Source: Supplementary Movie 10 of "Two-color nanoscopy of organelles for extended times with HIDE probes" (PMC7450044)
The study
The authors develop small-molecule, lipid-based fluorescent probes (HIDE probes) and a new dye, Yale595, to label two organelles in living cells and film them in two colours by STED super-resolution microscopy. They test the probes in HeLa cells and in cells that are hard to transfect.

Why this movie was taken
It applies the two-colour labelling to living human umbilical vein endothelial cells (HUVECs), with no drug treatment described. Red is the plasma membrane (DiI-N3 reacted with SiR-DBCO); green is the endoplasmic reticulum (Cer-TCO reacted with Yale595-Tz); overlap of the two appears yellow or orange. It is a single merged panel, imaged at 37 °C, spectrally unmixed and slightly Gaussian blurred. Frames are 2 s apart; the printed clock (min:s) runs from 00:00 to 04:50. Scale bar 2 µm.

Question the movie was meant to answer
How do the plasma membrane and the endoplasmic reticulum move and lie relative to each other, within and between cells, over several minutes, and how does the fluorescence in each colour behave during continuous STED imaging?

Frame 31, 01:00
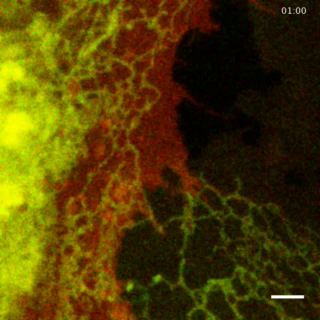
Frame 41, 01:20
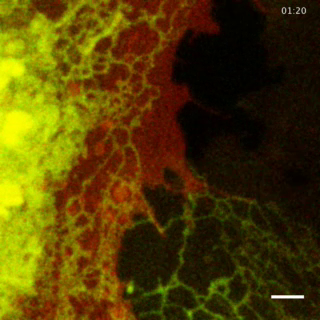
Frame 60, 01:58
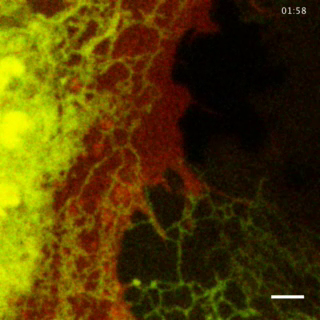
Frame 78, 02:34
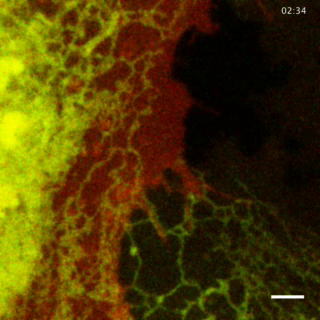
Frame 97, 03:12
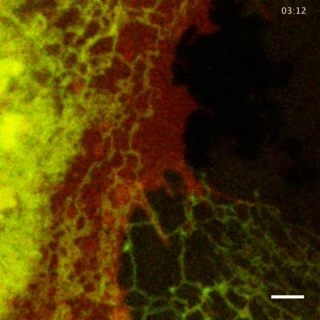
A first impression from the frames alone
A bright round body leaves the border quickly and ends on a growing ER tubule. Seen: the body rests beside the border for about two minutes. A matching body appears about 2 µm deeper at 02:08, and by 02:24 one sits about 2.8 µm away at the end of a growing tubule, which becomes a lasting bridge. It later stays attached beside that bridge. Known: ER tubules can hitchhike on motile endosomes or lysosomes. Inference: an organelle may be building this ER connection, with reversed direction and a long pause first. Identity between frames is not proven, because the jumps are large for 2 s sampling.

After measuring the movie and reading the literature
A moving round body starts an ER bridge
Once in this movie, a bright body about 0.4 µm wide darts away from a cell border, returns, and appears at the end of a new endoplasmic reticulum tubule that becomes a lasting bridge, which looks like the known hitchhiking of this network on moving organelles, although other tubules crossed the same gap without any such body.

What cannot be tested comes first. No marker identifies the body or the microtubules, frames are 2 s apart, and there is no drug control. That the body pulls the tubule is therefore an inference from one event.

The endoplasmic reticulum (ER) of the lower cell leaves an open gap beside its brightly labelled neighbour. A round body about 0.4 µm wide rests at the edge for 64 frames. At 02:08 it is 2.1 µm deeper, where it stays for about 14 s. At 02:24 it is in the gap, 2.9 µm from its last position, at the end of a thin new tubule. Each old place empties when the next one fills, so one body is the simplest reading. It is dimmer while deep, in a more crowded background.

Which leads? In frame 73 nothing is detected ahead of the body along two tested lines. Signal lies behind it, though only the part near the base is clearly above the earlier frame. One frame later the body has slipped back and a tubule runs ahead of it, reaching the upper ER by about 02:30. The bridge lasts to the end of the movie with the body beside it. The stated refutation, a tip ahead from the start, is not met in the sampled frames; the claim that the organelle builds the connection is only partly supported.

Three counts speak against needing a body. At least three body-free sprouts enter this gap, at frames 20-25, 65-67 and 141-146. One reached within 0.32 µm of the body's later position about 14 s beforehand, and the last crossed the gap. The ER can make this excursion unaided, perhaps on a shared track.

One of four other movies, a HeLa cell with the same probe, shows a body crossing an empty mesh and a tubule then near its path. There the order was judged by eye, because the body spoiled the line measurement. Two further HUVEC movies and the Sec61b movie showed no such event in sampled frames.

Fig. 4d of the paper appears to show this gap before and after, with the body's part between its panels. The text read does not discuss it; supplementary figure pages were not viewed. ER hitchhiking on moving lysosomes is established, as PMC8302662 reports. I judge the movement real, hitchhiking the likeliest reading at about 60%, and growth by the ER itself, with a passenger, the main rival at about 30%.

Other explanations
1. ER-driven growth (the ER's own motor or microtubule-tip attachment) with the body as passenger or ER swelling. About 30%. FOR: at least 3 body-free sprouts, one reaching within 0.32 µm of the same point; tip ahead from frame 74; growth between frames 72 and 73 not sampled. AGAINST: nothing detected ahead at frame 73.

2. Two different bodies. About 7%. FOR: large jumps, lower brightness while deep. AGAINST: each old site empties in the frame in which the next fills.

3. Artefact (splice, drift, focal plane). About 3%. AGAINST: even frame differences, neighbouring tubules in place.

Separate question of identity, compatible with the main reading or rival 1: dye aggregate, lipid droplet or dense ER/ceramide deposit instead of an endolysosome, about 30%. FOR: ceramide label, colour close to ER. Not testable here.

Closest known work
Nearest, opened: PMC8302662. It reports ER hitchhiking on motile lysosomes in neurons and says Arl8b and SKIP are required, citing Lu et al. 2020. Same: ER carried by a moving organelle. Differs: identified lysosomes, neurons. What is left as new here: only the cell type (HUVEC, unidentified body) and the order in one event, with the tip overtaking the body after the start.
PMC7744115 (Lu et al. 2020): tried, not in the open collection; known only through that citation.
PMC11318672 (opened at passages): mitochondria hitchhiking on ER, the reverse relation.
PMC8732269 (opened at passages): ER and lysosome distribution; nothing on tip-led growth in the passages seen.
PMC7090928 (abstract only): ER tubules extended by motors or microtubule tips; supports rival 1.
Guo et al. 2018 Cell: seen only as a citation, not read.

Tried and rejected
Two-body reading: not favoured, not excluded. Red signal as proof of plasma membrane origin: rejected, since body and ER ratios overlap. Splice or repeat: rejected. Automatic ridge detection in the gap agrees with the sprouts at frames 20-25 and 65-66 and the tubule from 73, but also picks up the resting body, so it was not used for counts. HeLa line profile: not usable for lead or lag at frames 16-17. Earlier statement that only the tubule with the body lasted: withdrawn, because a body-free sprout crosses at frames 141-146 and the movie then ends.

